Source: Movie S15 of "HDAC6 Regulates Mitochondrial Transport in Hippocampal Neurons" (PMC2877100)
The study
The authors culture hippocampal neurons (rat, according to the methods for mitochondrial isolation), label their mitochondria, and film them in axons by time-lapse fluorescence microscopy before and after adding drugs that act on the deacetylase HDAC6 or the kinase GSK3β. They also measure tubulin acetylation in parallel cultures.

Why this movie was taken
It is the last of three one-hour recordings of the SB216763 experiment (before the drug, first hour after, second hour after). SB216763 is a GSK3β inhibitor; this movie covers the second hour after it was added. Mitochondria carry the lentiviral marker MitoTurboRFP (red). Single panel, 63× oil objective, one frame every 10 s for about 1 h. The printed clock (h:min:s) restarts at zero for this movie, so it does not show time since drug addition. The text does not explain the thin blue line; it may be the path traced for a kymograph. No scale bar is visible.

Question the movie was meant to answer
How do mitochondria in the axon behave during the second hour in SB216763, in terms of how many move and how fast?

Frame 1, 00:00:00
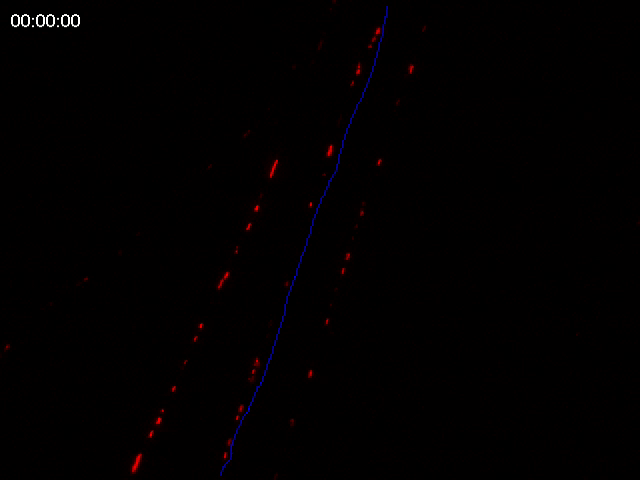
These hippocampal axons keep their mitochondria as separate short units, strung along microtubule tracks that run the length of each process. MitoTurboRFP shows only the mitochondria, so rows of dots and rods trace at least three roughly parallel axons, or bundles of them, with fainter ones to the side. Most of the organelles are short, a few are longer rods lying along the axon, and bare stretches separate them, as is typical of axons.

In other work, kinesin-1, coupled through Miro and TRAK adaptors, carries mitochondria toward the axon tip and dynein carries them back. Many stay parked for long periods, some anchored by syntaphilin, supplying ATP and buffering calcium locally. GSK3β can phosphorylate kinesin light chains and microtubule-associated proteins such as tau, and it may also act on HDAC6, which deacetylates tubulin. Blocking it with SB216763 could therefore change motor attachment, the tracks, or both.

The drug has already been present for about an hour, so this is a treated state, not a baseline. The mitochondria look discrete, with no obvious swelling or large pile-ups, which argues against gross damage. A single frame cannot show which are moving, and neither cell bodies nor axon tips are visible, so transport direction cannot yet be assigned.

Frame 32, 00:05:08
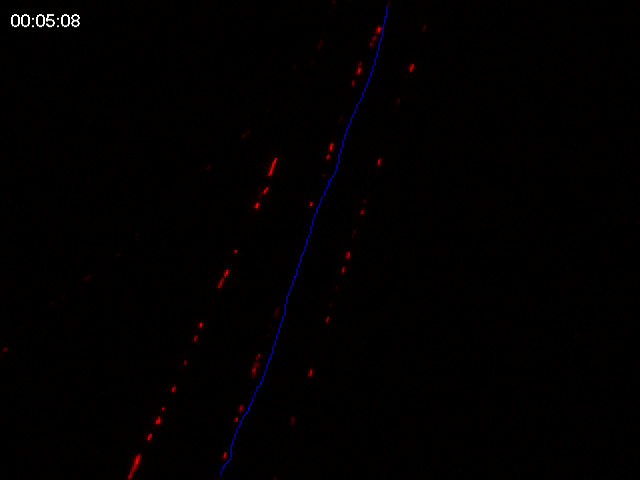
Most mitochondria stay parked while a minority travel, so motor transport still works in SB216763. In the axon with the long rods, a short mitochondrion runs up to its neighbour, sits against it by 1:38, then two units reappear by 2:38, one now nearer the long rod. The traveller probably slipped past on another track, but brief contact followed by departure of the original neighbour would look the same. Progress then nearly stops, as expected if motors detach or are outpulled, or an anchor engages.

Along the traced axon, faint mitochondria move both ways. One advances by fits over the first two minutes. Another, entering at about 0:30, runs the whole visible length the opposite way in under two minutes with nearly even steps, as if one motor type dominates. A third follows in that second direction from about 3:10, hesitates from 4:00 to 4:30 and is still moving at 5:08. Kinesin and dynein are therefore probably both active, though axon polarity is unknown. A bright mitochondrion there resolves into two units by 4:18, through fission or separation of two overlapping organelles. The neighbouring axon is nearly static. Without the earlier recordings, these movements cannot show whether the drug changed transport.

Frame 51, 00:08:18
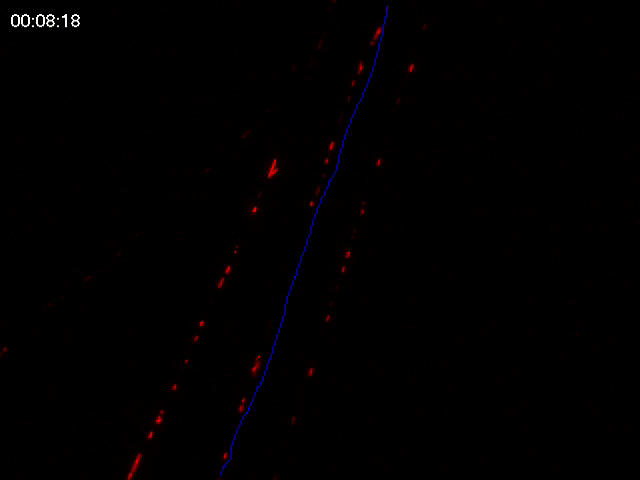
The mitochondrion that stalled below the long rod was only pausing. It barely creeps until 7:18, then runs up beside the rod by 7:48 and is still there at 8:18. A motor team probably re-engaged, or an opposing team or anchor let go. The two organelles form a V, so they overlap but stay distinguishable: the traveller has probably slid alongside on a neighbouring track. Their outlines show no sign of fusion, though exchange of contents cannot be judged with one marker.

Along the traced axon, a faint mitochondrion advances from about 6:20 to 8:18 in that same image direction, reaching and passing a bright parked one, so a stationary organelle need not block the track. A second enters at the other end by 6:00, meets the first in the bare stretch near 7:10, and carries on the opposite way until about 8:10, more slowly after the meeting. They have probably passed each other, which shows that opposed traffic can share one stretch of axon. The neighbouring axon stays almost entirely parked, so in SB216763 motility still varies between axons.

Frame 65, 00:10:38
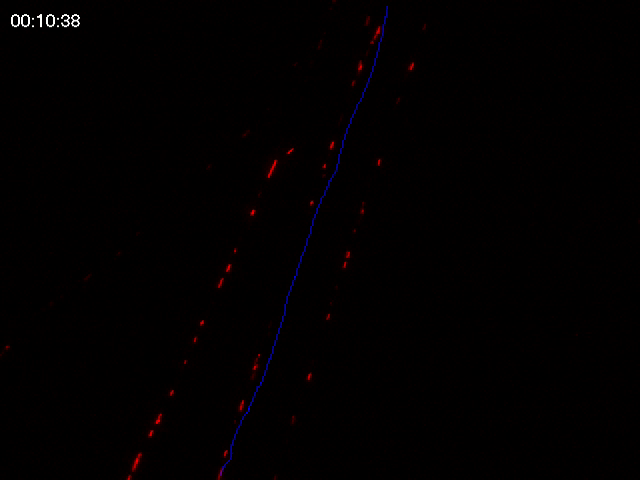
The motor-driven mitochondrion that had slid alongside the long rod now clears it, which supports passing rather than fusion. It still sits at the rod's lower end at 8:38, reaches the far end by 9:08, pauses there through 9:48, and has separated by 10:18, leaving the rod much the same length. Brief content exchange remains possible. Its departing path diverges from the rod, so it has probably followed an axon bend, branch or crossing neurite. By 10:38 it has barely moved again, repeating the run-and-pause pattern.

Along the traced axon, the faint traveller keeps running in the same direction, passes the parked mitochondria one after another with a short pause near 9:30, and is close to the end of the visible stretch at 10:38. A faster one, entering at about 8:00, covers nearly the whole visible length the opposite way by 9:40. The mitochondrion newly stopped near that far end is probably this traveller. The neighbouring axon shows only small shifts, so long runs in SB216763 remain confined to a minority.

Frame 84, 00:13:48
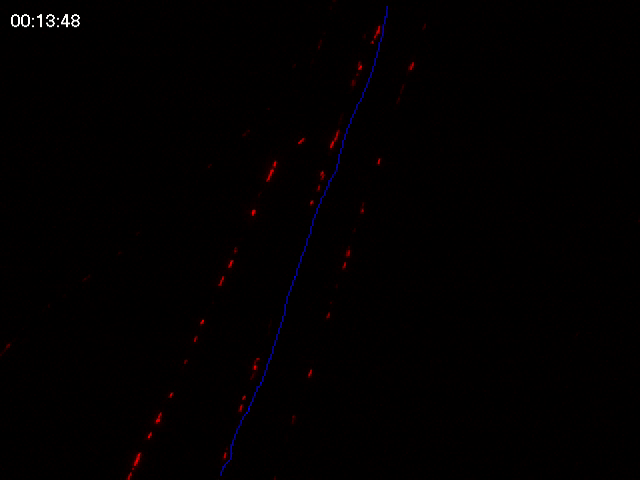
SB216763-treated motors are still capable of long, fast runs. Along the traced axon, a mitochondrion draws up to a parked one near one end by 12:18 and probably leaves as the unit seen at 12:48. It has passed well into the bare stretch by 13:18, and by 13:48 a unit lies against a bright parked organelle farther along. Nearly equal steps every 30 s fit one uninterrupted run, as expected when one motor type dominates, though identity across gaps is inferred.

A faint unit appears ahead of it at 13:18, and another beyond the bright organelle at 13:48 could be that one travelling the opposite way.

Two rods now look divided: one on the traced axon by 12:48, and the long rod at 13:48. Each could be undergoing fission, or overlapping organelles could be parting; the long rod's gap needs to persist before it counts as a split. The mitochondrion that left this rod pauses until about 12:48, then creeps onward. Most others stay parked.

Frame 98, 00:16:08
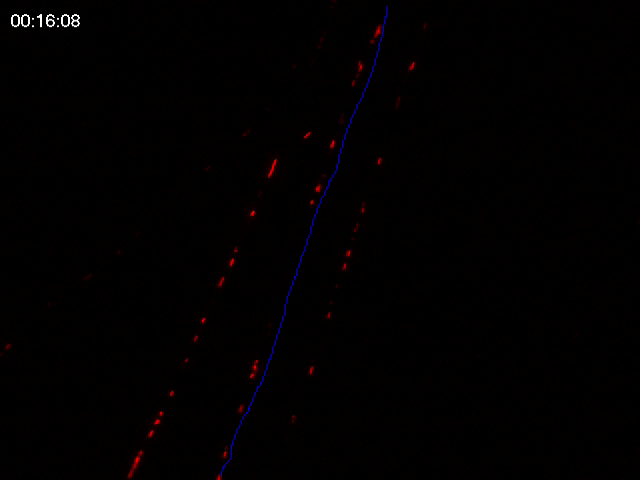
Traffic on the traced axon now clearly runs both ways, so kinesin and dynein are probably both active in SB216763. The long-range traveller clears the bright parked organelle and overlaps the next one by 14:08, then probably leaves the field by 14:38. Two mitochondria run the opposite way across the bare stretch between 14:08 and 14:38, and another probably follows: it lies beside one parked unit at 15:18, the next at 15:48, and a third at 16:08.

The previously quiet axon on the other side carries one too. A faint mitochondrion advances steadily past two parked ones from 14:08 to 16:08, at less than half the speed of these traced-axon runs. Its motors may be fewer, opposed or more heavily loaded, so moving mitochondria differ in speed as well as in how often they pause.

The long rod's gap lasts through 15:48 but closes by 16:08 as its parts draw together. That weakens lasting fission; they may have overlapped, touched or refused.

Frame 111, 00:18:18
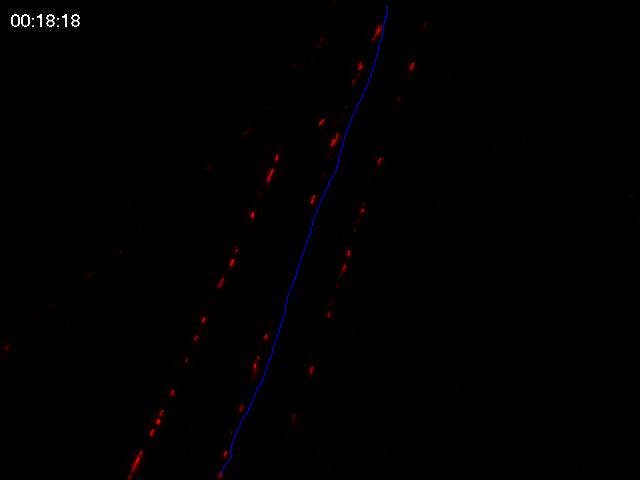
Opposite-direction runs continue along the traced axon in SB216763. The mitochondrion last seen beside the third parked unit has left it by 16:30, crosses most of the bare stretch by 16:48, reaches the parked cluster at its far end by about 17:10 and probably emerges beyond it. Going the other way, a mitochondrion that had rested below the cluster works slowly through it, then stands clear above it by 18:18. A much faster one crosses the bare stretch from 17:38, reaches a parked pair at 18:00 and the next parked organelle by 18:18. The pair's upper member had already joined its partner by 17:38; their combined signal hardly changes, so it shifted inward rather than leaving.

The mitochondrion that earlier left the long rod stays paused, with slight backward jitter, through 18:00, then advances abruptly by 18:18. A sudden restart suggests anchor release or motor re-engagement.

The long rod separates again from about 17:48, more widely by 18:00, and its parts edge closer by 18:18. Repeated opening and closing favours two touching mitochondria, or a pair joined by an unseen thin tether, over a single fission event. Most other mitochondria stay parked.

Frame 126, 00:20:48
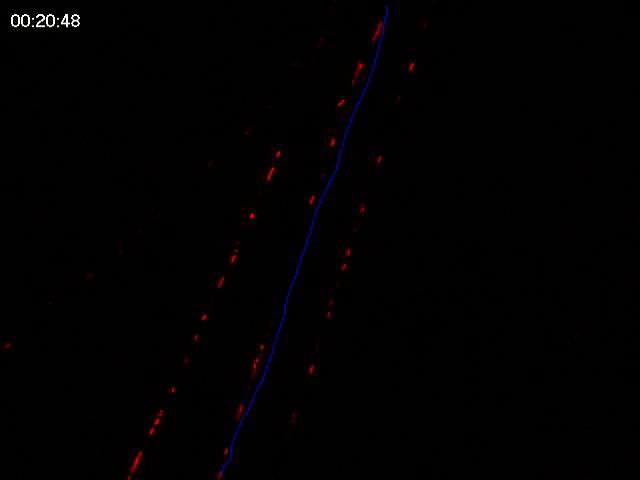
Motors on the traced axon keep moving a minority of mitochondria past parked ones in SB216763. The traveller that had crossed the bare stretch now runs on as a faint, elongated unit, just short of the next pair by 18:38. It overlaps that pair at 19:08 and has left the visible stretch by 19:38. Others then run the opposite way; the clearer one passes the parked mitochondria and crosses the bare stretch between about 19:30 and 20:38. Lower down, another mitochondrion creeps back toward the parked cluster throughout, far more slowly, as if its motors were opposed or often detached.

The mitochondrion that earlier left the long rod advances by 18:38, pauses through 19:38, steps forward by 20:00, slips back by 20:18, then advances farther. Reversals like this fit competing motors or elastic recoil against a partial anchor. By 20:48 it has come into line with the traced axon, which suggests a crossing or joining neurite.

The long rod's parts close by 19:38 and separate again by 20:00, so they remain two units that can move apart, though a thin tether cannot be excluded. Most others stay parked.

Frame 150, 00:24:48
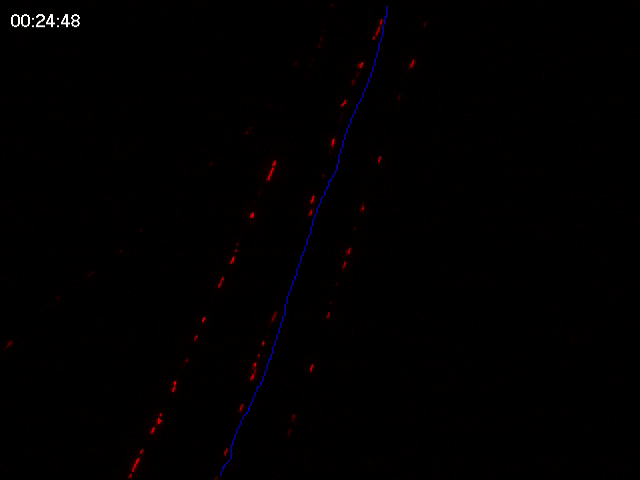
A mitochondrion has changed path: the one that left the long rod reaches the traced axon, where it parks by about 21:10 and later only slips back slightly. A branch point or two closely apposed axons could explain this.

Motors also drive fast traffic both ways past it. One traveller crosses the bare stretch toward the parked cluster between 21:40 and 22:10; another leaves the cluster side at about 22:30 and runs out of the far end by 24:18. The slow mitochondrion reaches the cluster's edge by about 22:18, then drifts out again. A further one emerges above the cluster at 22:48, but stops after half a minute and hovers there. From this stopped, elongated unit a small one departs after 24:00 and lies beside a farther parked organelle at 24:48, a fast restart, though identities are inferred.

On the neighbouring axon beyond the traced one, two faint mitochondria move slowly toward the cluster end; one remains beside a parked organelle at 24:48.

The long rod's parts stay apart through 23:30, then close end to end by 24:48, again consistent with reversible contact; fusion is unproven. A short mitochondrion on that axon becomes two units by 23:30, through fission or an arrival. Most others stay parked in SB216763.

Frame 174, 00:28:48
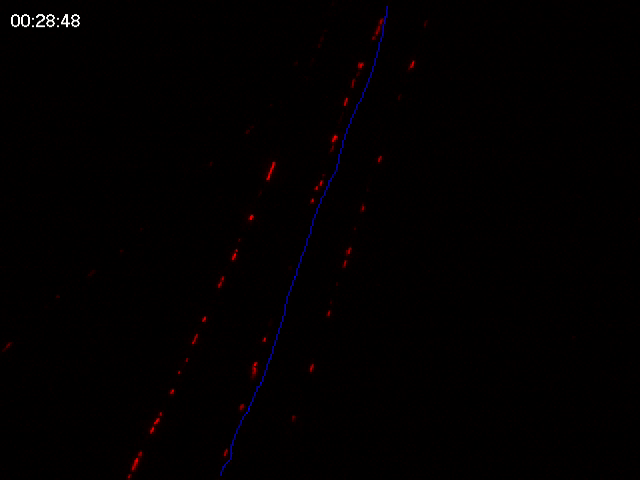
Motors send several mitochondria away from the parked cluster on the traced axon, at contrasting paces. The unit that had reached the far parked organelle does not stop there. It passes the next bright one at 25:30, then the arrival from the long rod's axon and the upper pair by about 26:10, and leaves the visible stretch after 27:00. A second, elongated unit that had hesitated in the bare stretch has jumped to the parked organelle by 27:00, waits briefly, and is also gone by about 28:00. A brighter one goes by stops and starts: it waits near 26:00, from 27:00 to 27:20 and again until 27:50, then reaches the same parked organelle by 28:30. Repeated stalls suggest opposed motors or brief anchoring. A small, faster unit overtakes part of its path at 28:08, and three units lie near the parked site at 28:48.

On the neighbouring axon beyond, the slow traveller continues toward the cluster end and leaves the field by about 26:10.

On the long rod's axon, a small mitochondrion runs up past a parked one and stops beside another by 25:30, creeps closer, and forms an elongated profile with it from about 27:00. Overlap, docking or fusion could explain this. The rod's parts stay touching or nearly so. Most others remain parked in SB216763.

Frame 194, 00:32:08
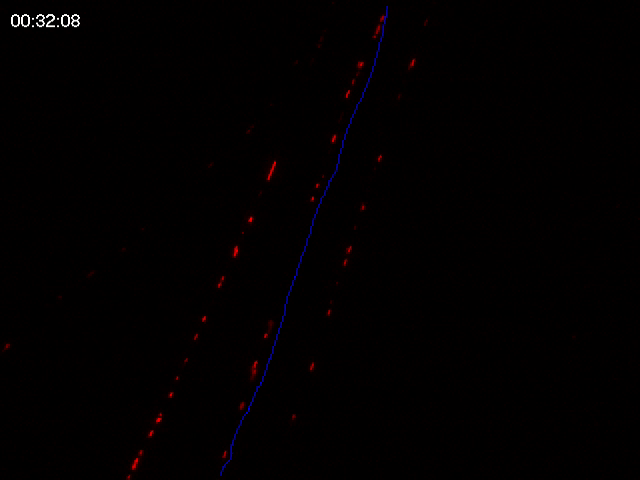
Motors again run mitochondria both ways along the traced axon, at higher speed than the creepers seen elsewhere in SB216763. The three units at the far parked site are two by 29:18, while one mitochondrion crosses the bare stretch toward the cluster between about 29:10 and 29:50. Another, beside the next bright parked organelle at 29:18, reaches the upper pair by 30:00, waits and leaves the stretch after 30:30. In the opposite direction, a faint, elongated mitochondrion draws clear of the upper pair at about 30:50, passes the bright organelle at 31:00, is in the bare stretch at 31:38 and nears the parked cluster at 32:08. Its nearly equal steps need fast, largely unopposed transport.

The mitochondrion that arrived from the long rod's axon, parked here for ten minutes, shifts abruptly toward its neighbour between 31:00 and 31:38, then stops, as if briefly released from an anchor.

On the long rod's axon, a small mitochondrion parts from the parked organelle it had joined, which argues against lasting fusion. It rests between parked ones at 30:30, then slides past a parked pair after 31:30 and overlaps the next organelle by 32:08. Farther down, a parked group separates, through sliding or fission. The rod's parts stay close.

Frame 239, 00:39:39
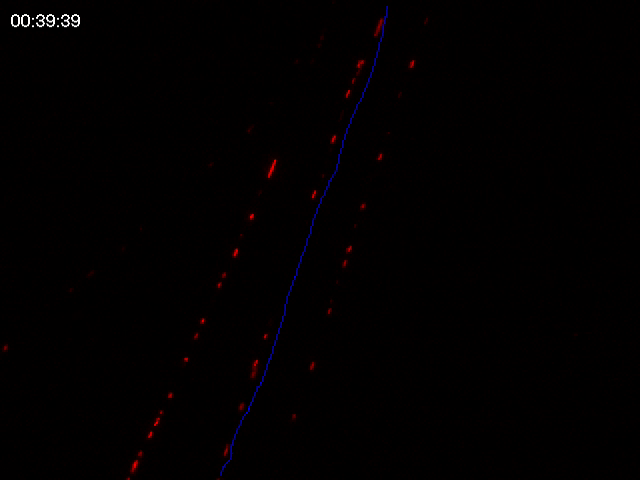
Motors keep sending mitochondria both ways through the traced axon in SB216763. The fast traveller nearing the parked cluster at 32:08 passes straight through it and is beyond by about 32:38. Two faint, elongated mitochondria in the bare stretch at 36:00 are also heading for the cluster, in tandem; at least one has run in from the far end since about 34:20, and they reach the cluster region by 36:40. The unit there at 37:09 is going the other way and leaves the far end by about 38:40; others cross in both directions before 38:19. Even steps between consecutive frames give these directions, though close passings leave some identities inferred.

On the same axon, the upper mitochondrion of a separated pair closes on its partner by about 33:28, and after some jitter the two form one elongated profile at 39:39.

On the long rod's axon, the small travelling mitochondrion emerges beyond another parked one, pauses until about 34:00, then runs up to the rod by 34:30. It touches the rod's lower end at 36:00 and then merges with its outline. The rod's total signal stays about a sixth higher, so the newcomer has stayed, by docking, overlap or fusion. Lower on that axon, another small unit creeps into its neighbour's profile after 37:09, and a nearly touching pair has parted by 36:00. Most others stay parked.

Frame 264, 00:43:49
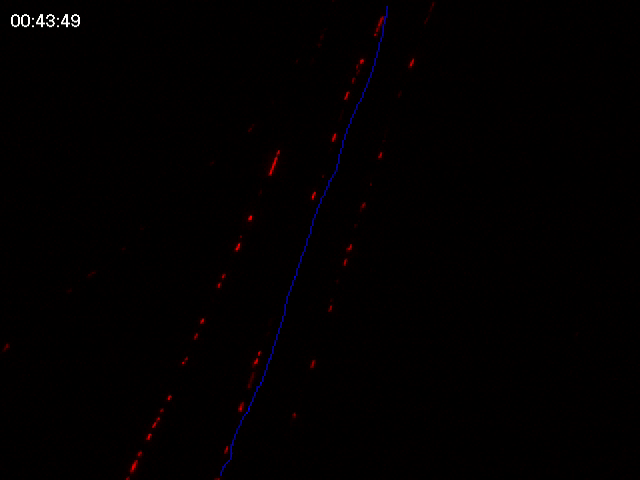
Motors run a faint, elongated mitochondrion along the traced axon and through the parked cluster in SB216763. It lies between two bright parked organelles at 41:01, is just past the next parked one at 41:39, enters the cluster at about 42:15 and is beyond it at 42:31. Its steps stay nearly equal, so parked mitochondria, even several together, leave room for fast transport. Beside the cluster, a bright mitochondrion barely moves until 43:09, then reaches its neighbour by 43:49, as if released from an anchor.

The long rod's upper part slides outward from 41:39, shows a gap at 43:09, and nearly touches again by 43:49. The rod's total signal does not fall, so nothing has left it. The part now sliding out may be the mitochondrion that came in at about 34:30, or the rod's original upper unit. Its earlier compact shape therefore probably reflected overlap, not stable fusion, although a tether remains possible.

On the axon beyond the traced one, a small mitochondrion appears between parked ones by 41:39, then only jitters, so it has probably paused. Most others stay parked.

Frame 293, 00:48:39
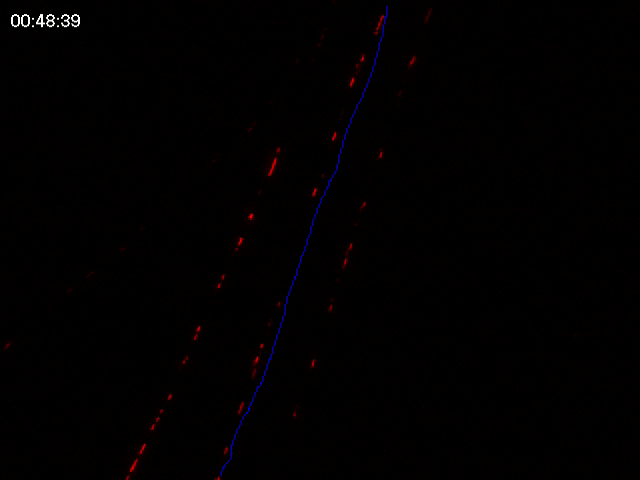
Motors carry another mitochondrion out of the traced axon's parked cluster in SB216763 at high speed. A small unit stands clear of the cluster at 44:39, is beyond the next bright parked organelle at 45:31, passes the upper pair and the end rod by 46:19, and leaves the visible stretch. The unit beside the end rod at 47:00 is heading back in; it nears the upper pair by about 47:20, then a unit retraces that path and is gone by 48:00. This is either a reversal, as when the opposing motor takes over, or a second mitochondrion passing it.

Two faint units separate above the cluster at 46:19. One steps into the bare stretch by 47:01 and stays put through 48:39, while the other remains behind; another small unit is then creeping out of the cluster. Pausing away from a bright parked organelle suggests motor detachment or local anchoring, without a visible obstruction.

Parked mitochondria also shift briefly. On the same axon, the earlier arrival from the long rod's axon advances to a small neighbour, mostly by 46:19, and they share one profile. On the long rod's axon, the upper member of a pair closes on its partner only after 47:49, as if released from an anchor. The rod's parts show a gap again from 47:01, further favouring reversible contact. Most others stay parked.

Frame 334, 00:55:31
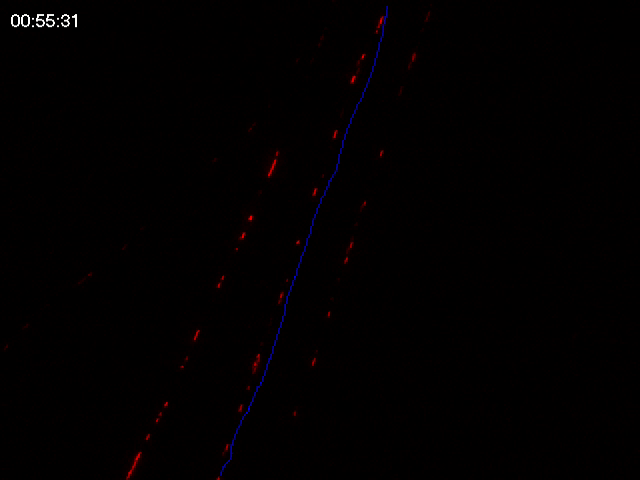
Motors pull apart two mitochondria that had met beside the traced axon's bare stretch, another sign that close contact in SB216763 need not mean fusion. The small unit leaving the cluster creeps up to the fainter of the two units waiting there by about 50:20, and they overlap until 52:10. The bright newcomer then runs on alone, passes the second waiting unit, slows and stops in the bare stretch by about 53:40, slipping back slightly. The fainter partner stays behind, then drifts back toward the cluster by 54:19. Near 53:00 another mitochondrion runs the opposite way, crosses the newcomer's path and goes on through the cluster, so fast and stalled organelles share this stretch. At 55:31 the second waiting unit looks brighter and longer because a fresh traveller, leaving the cluster side at about 55:00, has drawn up beside it. A small unit also appears on the cluster's other side.

On the axon beyond, a faint mitochondrion enters at about 50:30 and passes four parked ones, slowly but with few pauses.

On the long rod's axon, a pair closes abruptly between 51:01 and 52:01 and stays joined in outline, while the organelle below it resolves into two, through fission or separation. Another mitochondrion creeps toward its neighbours. Most others stay parked.

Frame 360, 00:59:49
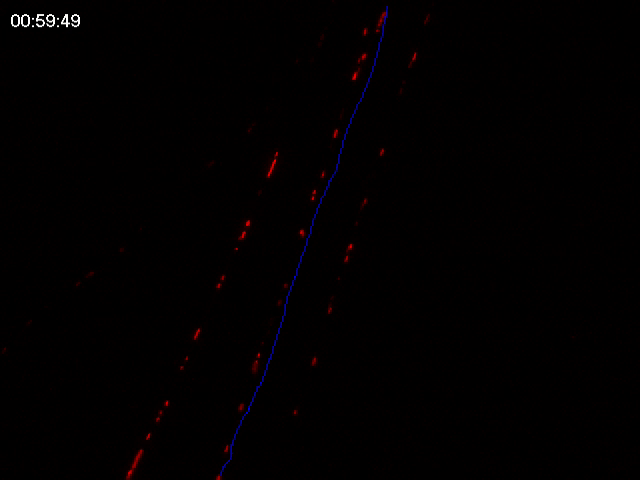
Motors carry one mitochondrion on an unusually clear long run along the traced axon, away from the cluster. It waits beside the faint parked organelle from 55:30 to 55:50 and then leaves, so that apparent docking was only a stop in passing. Nearly even progress past three parked organelles to the upper pair by 57:39 suggests one motor type dominates. It reaches the pair's far member by 58:19 and pauses through 59:09. A unit beyond the pair at 59:49 is probably this traveller resuming, though one entering from the other end is possible.

In the bare stretch, the mitochondrion that stopped there earlier shifts and brightens at about 59:20, just after another unit appears beside it; an arrival overlapping it is the simplest reading. Extra units also gather farther along. On the axon beyond, the slow traveller reaches a further parked mitochondrion by about 58:20, still moving in the direction of the earlier travellers there. On the long rod's axon, a pair draws together by 59:09, while the rod's parts stay close.

Through the second hour in SB216763, bidirectional transport persists in a minority of mitochondria; any drug effect needs the earlier recordings.

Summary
In these SB216763-treated axons, mitochondria remain discrete. Most stay parked, while motors move a minority along microtubule tracks. Traffic is heaviest on the traced axon, probably driven by both kinesin and dynein, because mitochondria run in opposite directions throughout (clear from the first 5 min). The fastest cross its whole visible length in about two minutes (0:30–2:20, 8:00–9:40, 12:10–14:38). Travellers pass parked neighbours, each other and the whole parked cluster (32:08–32:38, 42:15–42:31), so stationary mitochondria do not block the tracks.

Other mitochondria pause, creep and restart. One stalls below the long rod until 7:18, slides past it by 10:18, restarts abruptly by 18:18 and parks on the traced axon by about 21:10, so it has taken a branch or crossing path. Another works up the long rod's axon from about 24:40, joining and leaving a parked neighbour, and stays with the rod from 34:30. Anchor release or shifting motor balance could explain such restarts. Contacts often separate again; fusion and fission remain unproven. Traffic continues to 59:49 with no obvious swelling or large pile-ups.

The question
The movie answers this partly. During the second hour a minority of mitochondria move, in both directions. On the traced axon, I count about thirty crossings of the bare stretch; on the other axons, movement is rarer and usually slower. Speeds range from creeping (18:38–20:48) to fast, nearly even runs (13:00–14:38, 30:50–32:08, 55:50–57:39). On the axon beyond, two slow travellers took about 9 to 14 minutes, depending on how their paths are linked, to cover the length that fast ones on the traced axon cover in about two.

The same axons can be recognised in the recording before the drug. There too most mitochondria are parked and runs go both ways, but I count only about eighteen crossings of the matching stretch. Typical run speeds differ little. This fits more frequent travel after GSK3β inhibition, but it is one axon counted by eye, and the earlier recording is dimmer, so faint travellers may be missed. A moving fraction and speeds in micrometres per second cannot be given: there is no scale bar, and some identities are inferred.

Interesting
1. Motility differs between neighbouring axons under the same drug. Anchoring, track acetylation, activity or axon identity could set this. I am fairly sure of the difference, not its cause. Test: image more axons, then stain the same ones for syntaphilin and acetylated tubulin.

2. The long rod's parts repeatedly separate and close (gaps at 13:48, 17:48, 20:00, 43:09 and 47:01). The first visitor leaves the rod's total signal unchanged once it has passed; the second, arriving at 34:30, leaves it about a sixth brighter for the rest of the hour. The rod can therefore be passed without net gain or can keep a newcomer, by docking, overlap or fusion. I am confident of the gaps and the lasting gain, less so of separate membranes. Test: photoactivate matrix GFP in one part to see whether contents mix, and image at super-resolution.

3. Parked mitochondria on the axon beyond the traced one all shift toward the same end by similar amounts between 00:00:00 and 59:49. Several on the traced axon's upper part do so too, while others lower on it and on the long rod's axon hardly move. The even shift suggests sliding of the whole process rather than stretching; uneven specimen movement is possible. I am confident of the shift, unsure of its cause. Test: track substrate beads, the axon membrane and photobleached microtubule marks alongside mitochondria.

